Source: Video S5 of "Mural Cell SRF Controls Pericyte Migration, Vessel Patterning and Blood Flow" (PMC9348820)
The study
The authors delete the transcription factor SRF in mural cells (pericytes and vascular smooth muscle cells) of mice, using a tamoxifen-inducible Pdgfrb-CreERT2 and a floxed Srf gene, and examine the blood vessels of the retina.

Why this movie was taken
It is intravital microscopy of blood flow in the retinal vessels of living mice. Fluorescent beads 2 µm across were injected into the circulation as tracers, and a bolus of beads is given during the recording. Bright signal is bead fluorescence, in greyscale; the length of a bead streak in a frame reflects its speed. Left panel: control (Ctrl). Right panel: mural cell Srf knockout (Srf-iMCKO). Vessels are not labelled as arteries or veins. Each panel has a horizontal seam, possibly from joining separately recorded fields (not explained). The printed clock runs from 0 to 2400 ms over 301 frames, about 8 ms per frame. Scale bar 500 µm. The age of these animals is not stated in the text available.

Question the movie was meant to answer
How do beads move and distribute through the retinal vessels in control and knockout mice?

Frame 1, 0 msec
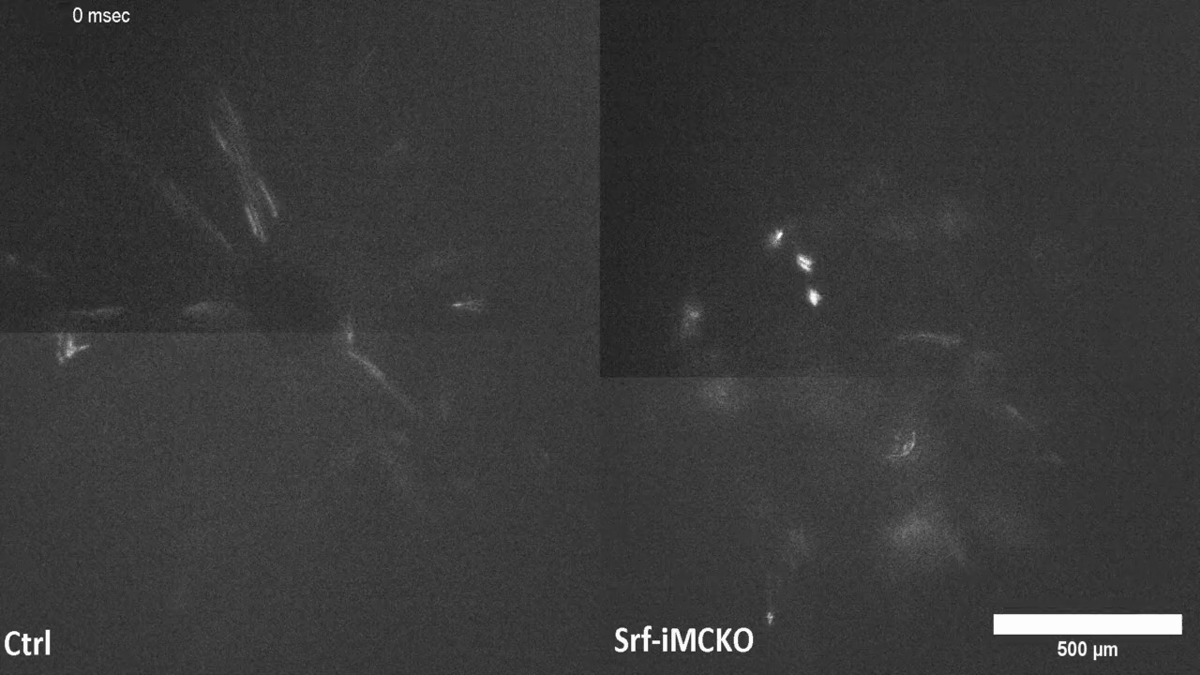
The retinal circulation is a closed tree: arteries radiate from the optic nerve head, feed capillary beds, and drain into veins that converge back on it. Smooth muscle cells wrap the arteries, and pericytes cover the capillaries. By contracting and supporting the wall, these mural cells set vessel diameter, and so resistance and the sharing of flow between branches. In other work, SRF drives actin and contractile genes in smooth muscle, so its deletion would be expected to weaken tone. The beads, smaller than red cells, ride with the plasma and test whether flow speed and routing change.

At the start, beads are sparse in both retinas, consistent with the main bolus not having arrived. In the control, several beads are moving fast, drawing streaks of roughly 100 µm along straight paths that point toward a common centre, probably the optic nerve head. Direction, and thus artery or vein, cannot be read from one frame. In the knockout, three compact bright signals lie in a row, suggesting slow or arrested beads in one vessel, yet a longer streak elsewhere shows that some flow is brisk. The hazy patches could be out-of-focus beads, so they are not evidence of leakage.

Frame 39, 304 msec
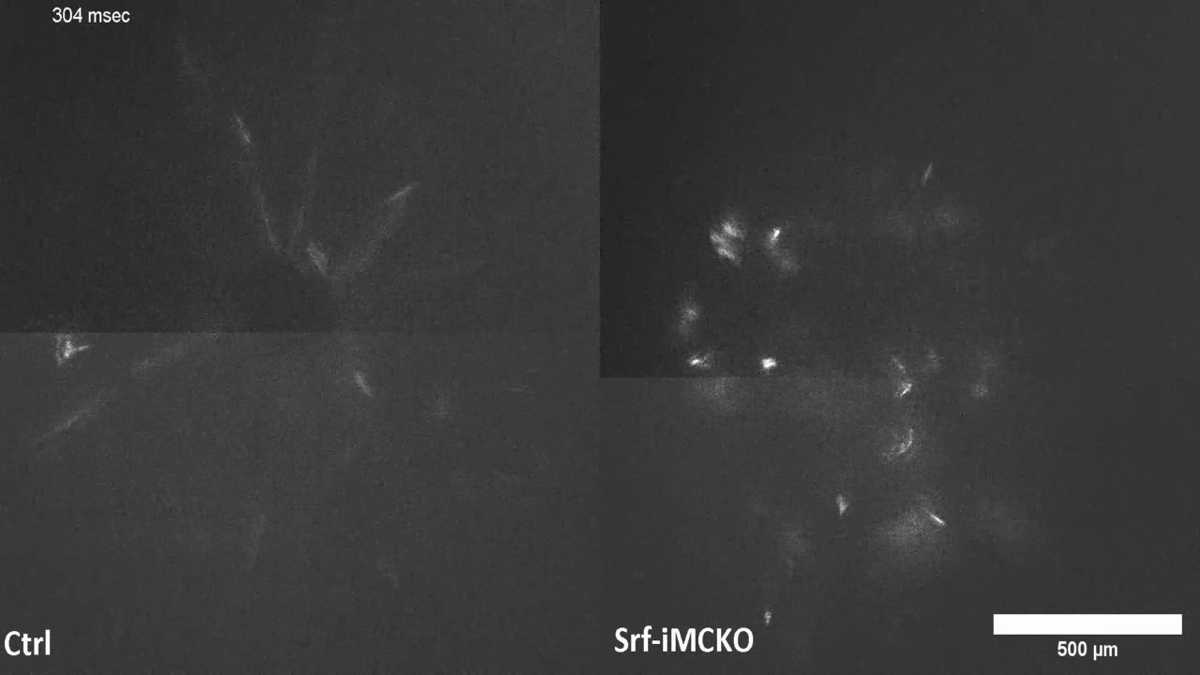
Blood in the control retina keeps running fast through its radial vessels. Beads streak along several spokes that meet at one centre, and each has gone within a frame or two. A streak of 100 µm or more within one 8 ms frame implies at least about 12 mm/s, though these sparse, fast beads cannot be matched between frames well enough to tell inflow from outflow.

Blood in the knockout moves slowly enough to follow bead by bead, and this separates its vessels by direction. In the upper and lower trunks beads leave the probable optic nerve head, as in arteries; one in the lower trunk slows from about 11 to 4 mm/s between 48 and 96 ms. Long streaks in the upper trunks at 216-224 ms show that arterial flow then jumps, a first hint of a pulse. In the upper-left vessel beads run toward the nerve head at about 6 mm/s, as in a vein. The cluster at 304 ms belongs to this inflow, so it is returning blood, not an arriving bolus. My earlier reading needs correcting: only one of the three compact signals stays put, perhaps a lodged bead, and the other two leave within 24 ms. The control also has a fixed spot. The unchanging haze is not passing beads.

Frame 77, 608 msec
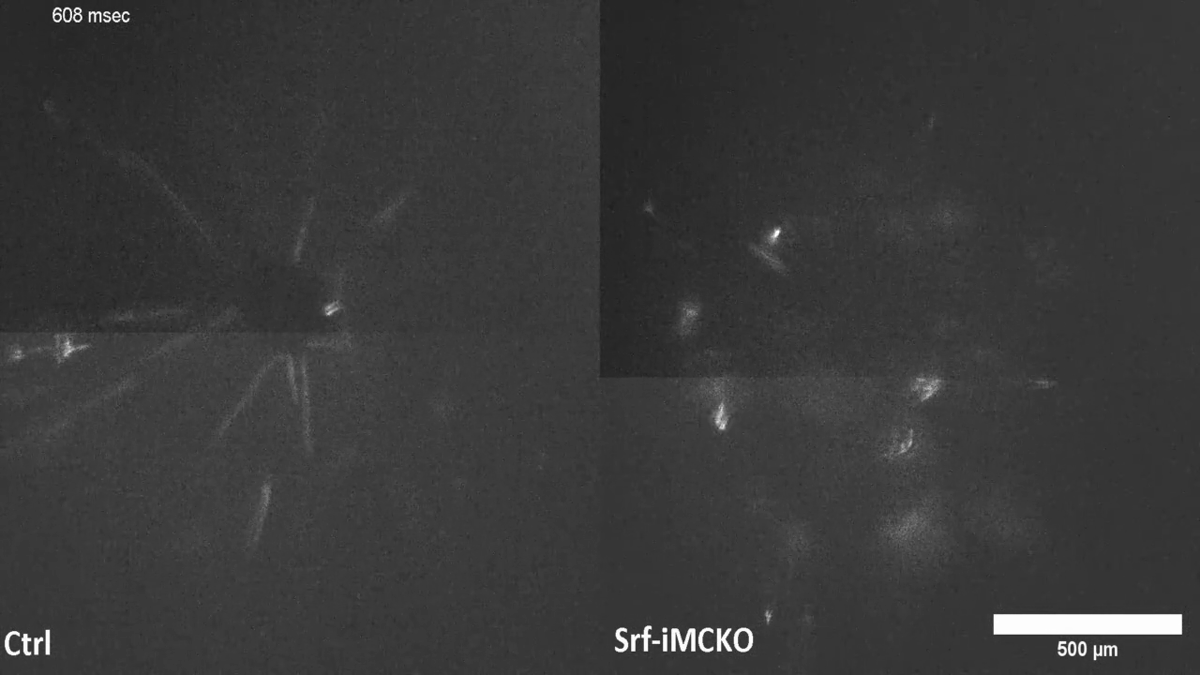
Blood in the control retina keeps running fast through many parallel branches: by 608 ms beads streak along about a dozen spokes around the probable optic nerve head, more than at 304 ms. The longest clear streaks, roughly 200 µm in one 8 ms frame, imply about 25 mm/s. Adaptive optics puts mean speeds in mouse retinal arterioles at about 10-23 mm/s [PMC6516827], so this is fast but plausible, if the scale bar holds. Tracer counts still fluctuate.

The knockout's arteries appear to pulse. Long streaks cross the upper trunk at 328-336 ms and reappear near 456, about 120 ms apart and in step with the surge near 220. Between surges beads shrink to near-dots, and one in the lower trunk slows from about 8 to 2 mm/s between 400 and 440 ms while still moving outward. A heartbeat with weak diastolic flow fits this; weak mural contraction might contribute, though pressure and diameter are unmeasured.

The beads clustered at 304 ms reach the nerve head by about 336, and another bead runs inward along a lower-left vessel near 570 ms, so that vessel is probably a second vein. Besides the fixed bright spot, a curved mark holds its shape throughout, so it is trapped beads or static fluorescence, not flow.

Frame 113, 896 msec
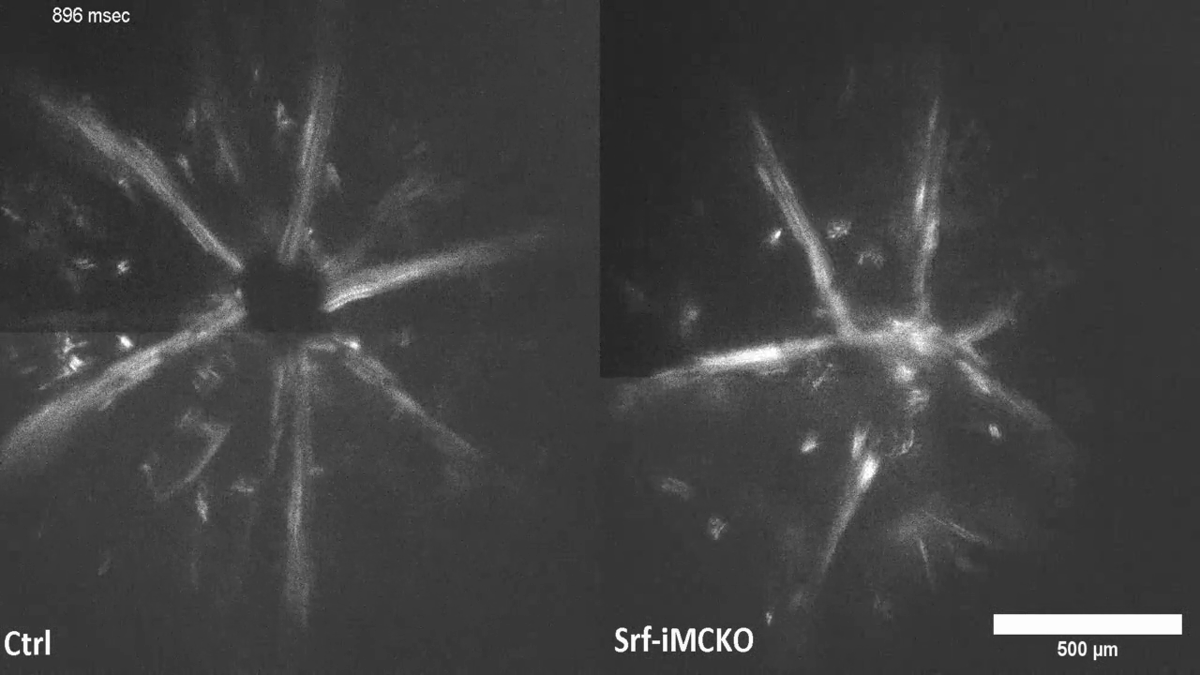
The bolus now reaches both retinas, and beads pour through their radial vessels. Dense streaks fill about six spokes around the control's optic nerve head by 896 ms, while a similar star converges on one centre in the knockout, so its main trunks are perfused and my earlier contrast in radial pattern reflected sparse tracer. The first-filled spokes are probably arteries; in the knockout they are the same trunks along which beads had been moving outward. Slower, compact beads between the control spokes probably mark smaller branches.

The pulse in the knockout's arteries now shows across the whole tree. Beads sit as near-dots at 752 ms, join into streaks at 776-784, separate into chains by 848, and streak again at 888-896, about 112 ms later, which suits a mouse heartbeat. Flow does not stop between beats, since beads in the upper trunk still advance outward at about 9 mm/s near 750 ms. Control beads form long streaks at all these times. Without SRF, arterial walls may damp the pressure pulse poorly; heart rate or pressure differences could contribute. This refines my "slower flow" reading: speed depends on the moment in the cycle.

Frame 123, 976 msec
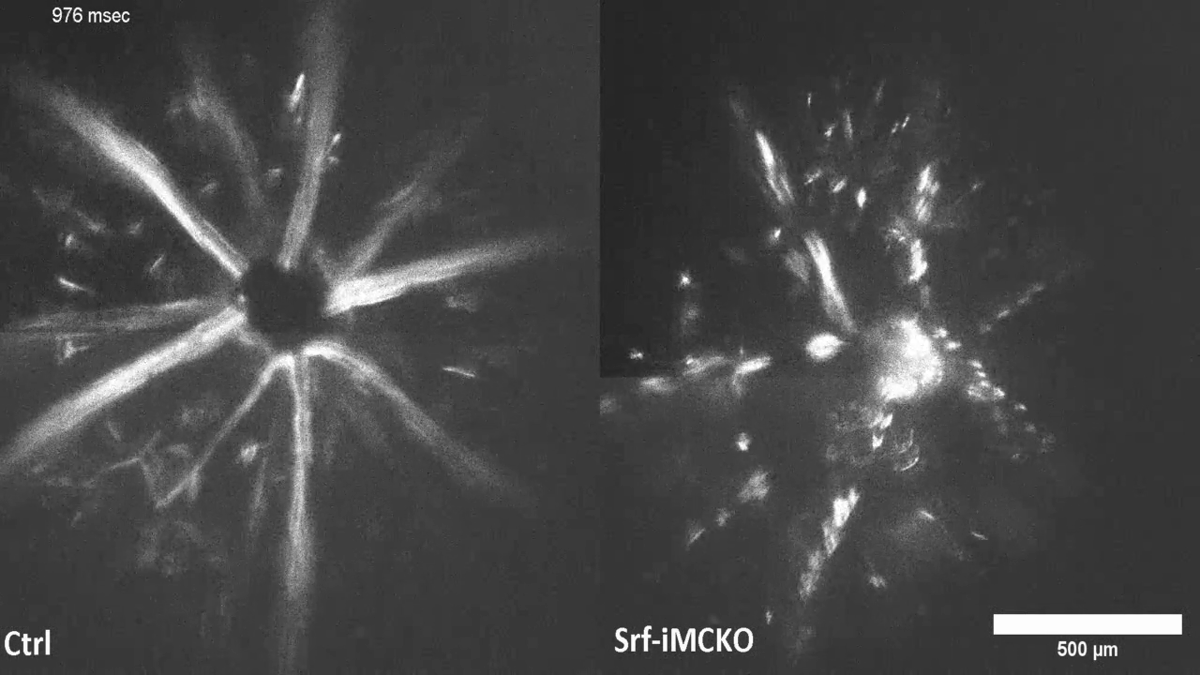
Flow through the knockout's trunks is slowing within what is probably one heartbeat, while the control keeps its fast stream. Knockout beads still draw continuous streaks near 912 ms, separate into chains of short marks by about 936-952, and remain mostly compact at 976. This graded slowing, about 110 ms after the previous one, supports a pulse. One reading is that arteries without SRF lack the tone to keep flow going through diastole, although a stiff or leaky-valved upstream circulation could do the same. Slowing is uneven, since one trunk still streaks at 976. Beads also crowd over the probable optic nerve head, perhaps slowed in the central vessels, while small marks between the upper trunks suggest that tracer is reaching smaller branches.

In the control, the first six spokes brighten and fainter ones emerge between them. These may be veins receiving beads after capillary transit, but later-filling arteries are possible. Dense, overlapping streaks could hide some control pulsatility.

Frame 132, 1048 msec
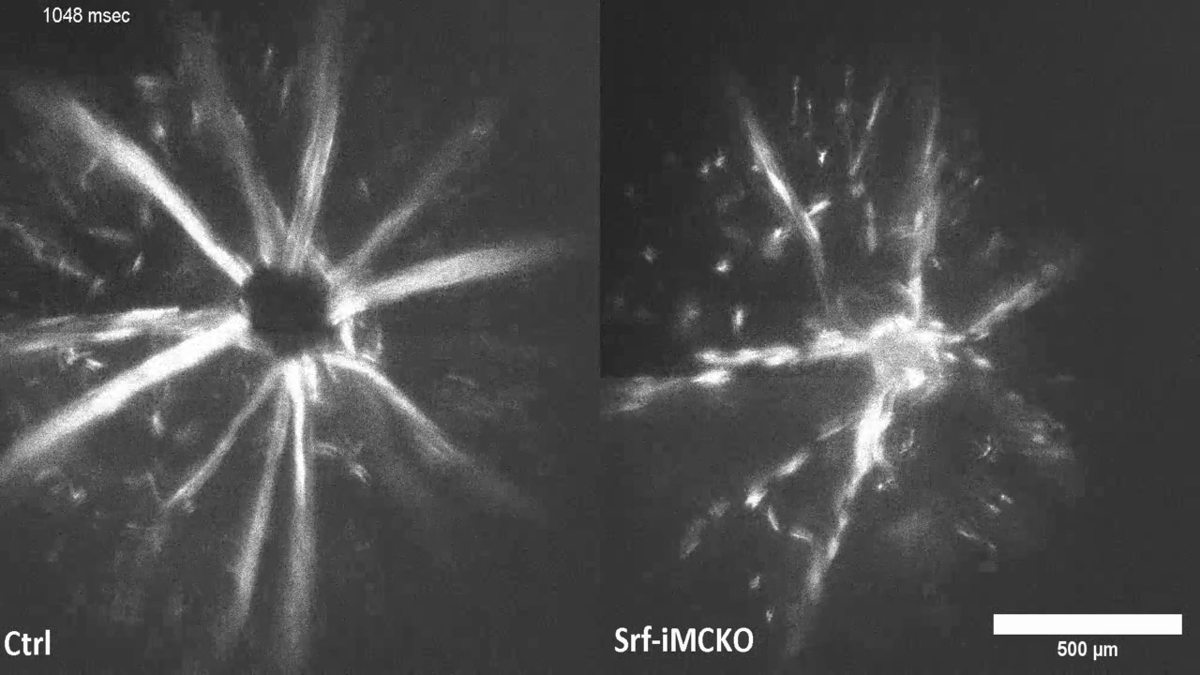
Blood in the knockout's arteries completes one probable heartbeat here. Along every trunk beads become compact by about 992-1008 ms, then join into continuous streaks across the tree at 1016, within one 8 ms frame, and begin separating into shorter segments by 1048. A rapid upstroke after a decline of roughly 100 ms resembles systole and diastolic run-off, and surges about 120 ms apart suit a mouse heart rate.

In the leftward trunk beads advance away from the optic nerve head at roughly 7 mm/s during the slow phase, so this trunk too is probably an artery and its forward flow persists in diastole. Poor arterial tone could allow this large swing, but resistance and heart function are unmeasured.

The control keeps continuous streaks throughout, and its later spokes brighten between the first ones. In the late spoke beside the upper vertical one, the bead pattern shifts toward the nerve head from frame to frame at roughly 30 mm/s, so this spoke is a vein. Tracer has therefore already crossed capillaries there.

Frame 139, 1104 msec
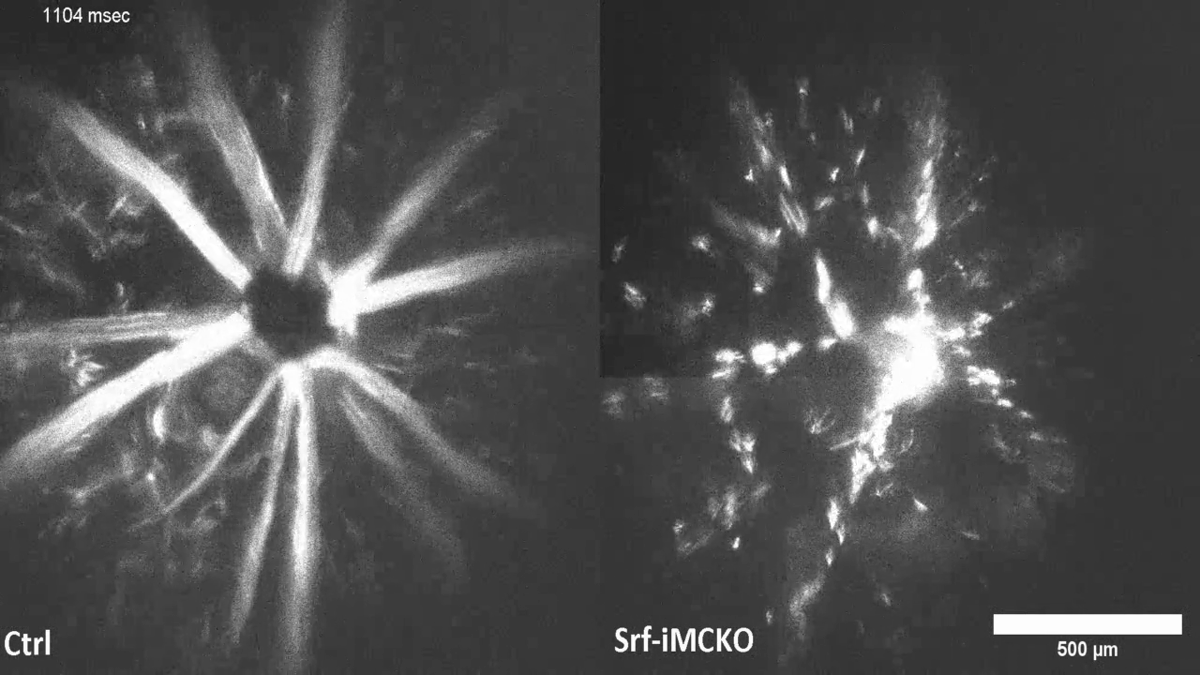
Blood in the knockout's arteries enters another slow phase. Trunks that still carried partly joined streaks at 1048 ms break into chains of short marks, and by about 1088-1104 ms the leftward trunk holds mostly rounded beads. Slowing again, some 70-90 ms after the 1016 ms surge, fits repeated diastolic run-off. It is uneven, since trunks above the optic nerve head still draw elongated marks, so local resistance probably differs. Beads in two side trunks also thin out while the nerve head brightens, perhaps because tracer arrives in packets or crowds centrally. More compact beads lie between the trunks, probably in smaller branches. The lower-left vein is only partly filled and the upper-left vein holds little tracer.

In the control, streams stay continuous, and the later spokes brighten toward the strength of the first six, with another emerging at lower right. Beads in this new spoke also shift toward the nerve head, at roughly 27 mm/s, so a second late spoke proves venous. Control veins thus begin to fill about 100-200 ms after the arteries, a quick capillary passage.

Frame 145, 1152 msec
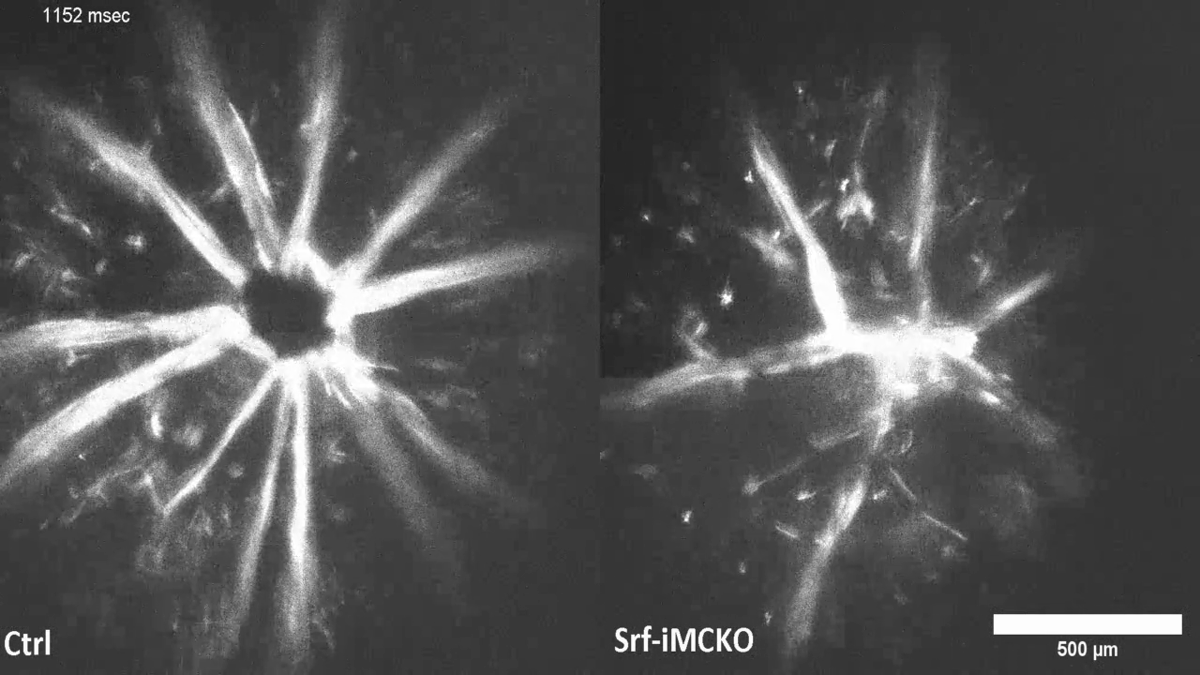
Another pressure pulse probably drives blood through the knockout's arteries. Beads stay compact until 1128 ms, then join into streaks along most trunks by 1136, within one 8 ms frame. This surge comes 120 ms after the one at 1016, strengthening the heartbeat reading. Before it, beads in the leftward trunk move outward at roughly 10 mm/s or a little less, and those in the lower trunk have slowed to about 2-3 mm/s. Arterial flow therefore slows in diastole without reversing, and by different amounts in different trunks.

The bead mass over the nerve head shrinks as trunks fill by 1144 ms, suggesting that beads crowd there until systole flushes them outward. By 1152 the lower and upper-right trunks dim while others brighten, probably reflecting uneven tracer delivery. Many beads between the trunks remain compact during the surge, consistent with slower flow in small vessels.

The control still streams continuously. Its horizontal leftward spoke, made of separate strands, brightens; such strands would suit laminar venous inflow from tributaries, though direction in this spoke is not yet resolved.

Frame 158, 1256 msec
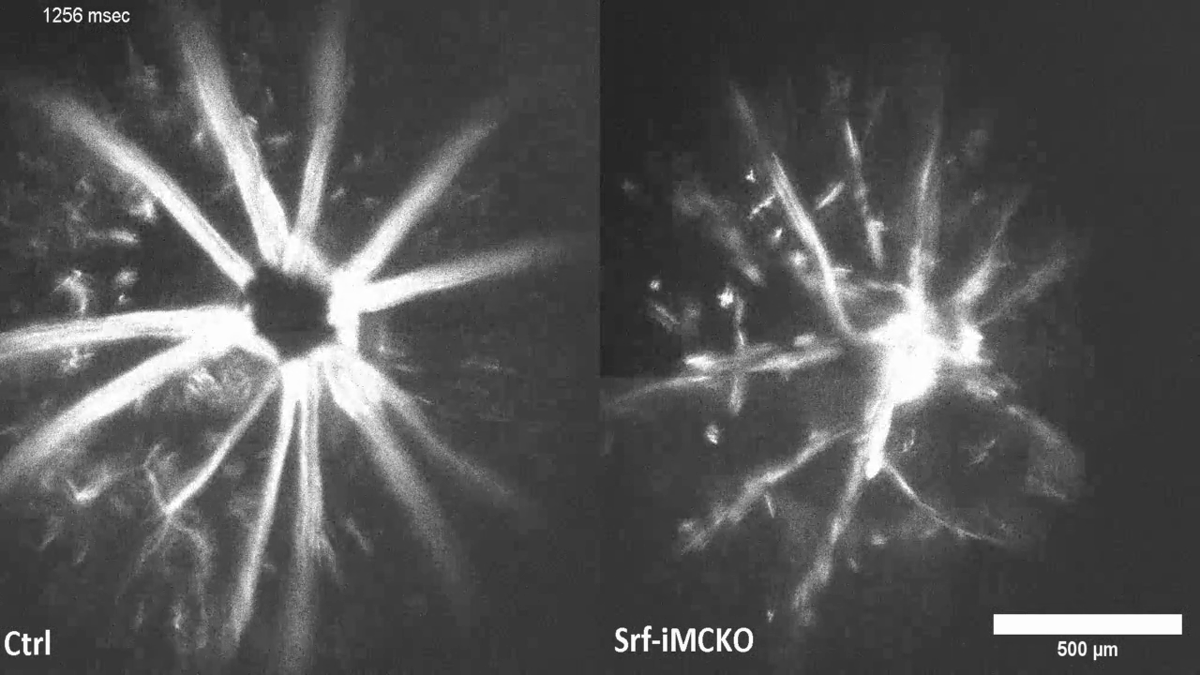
Blood in the knockout's arteries completes another probable heartbeat. Trunk streaks break up by 1168-1184 ms, become mostly rounded beads by 1224, and rejoin across the tree by 1240. This surge, roughly 100 ms after that at 1136, makes the rhythm consistent over several beats, with brief systolic acceleration and longer run-off. Poor arterial tone remains a plausible cause, not a demonstrated one.

Tracer is also spreading into other vessels. By 1256 ms the lower-left vein, where beads had earlier run inward, is traced well beyond the optic nerve head, and beads between the upper trunks stretch into radial streaks, although they were compact at 1240. Both accelerate about 16 ms after the arteries, as if the pulse reached them with a short delay.

The central bead mass stays bright through the 1240 surge, although it is near saturation, so this is weak evidence against systolic flushing.

The control keeps continuous streams in both early and late spokes with no comparable break-up. Beads in its horizontal leftward spoke now also appear to shift toward the nerve head, which makes it probably a third vein.

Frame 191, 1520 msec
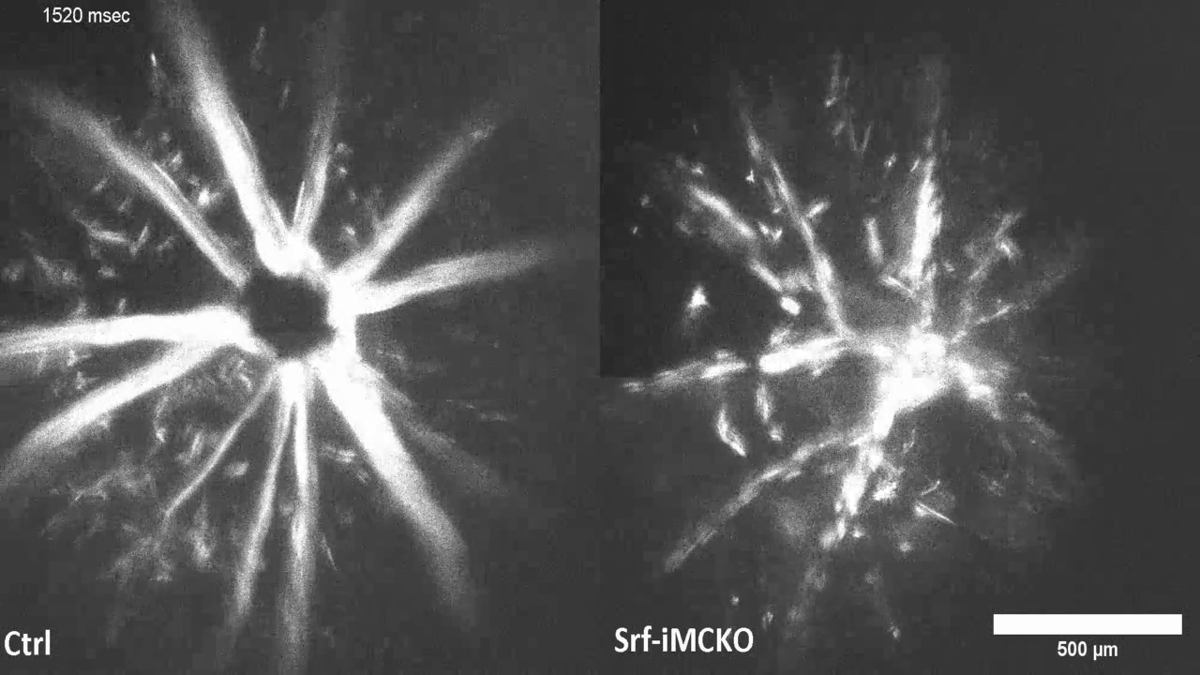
Two more heartbeats probably pass through the knockout's arteries. Beads are mostly rounded at 1344 ms, join into continuous streaks along the upper, lower and leftward trunks at 1352-1368, are compact again by 1432-1456, streak at 1472, and break up by 1520. Surges 112-120 ms apart hold the rhythm.

The upper-left vein now fills. It brightens steeply around 1330 ms, roughly 400 ms after the arteries, whereas the control's veins filled about 70-260 ms after theirs. Tracer therefore seems to take longer to cross this knockout's vascular bed, perhaps through wide, slow channels; dilated large vessels and microvessels are reported in these mice [PMC10454173]. The upper-left vein carries short strands both in and between surges, so little of the arterial pulse reaches it. The lower-left vein does pulse, with compact beads at 1472 that streak by 1504-1520, some 30 ms behind the arteries. Compliance and resistance between artery and vein would produce such a delay.

In the control, streams stay continuous. The lower-right vein becomes very bright while the upper vertical spoke dims, as expected when veins collect tracer and arteries clear.

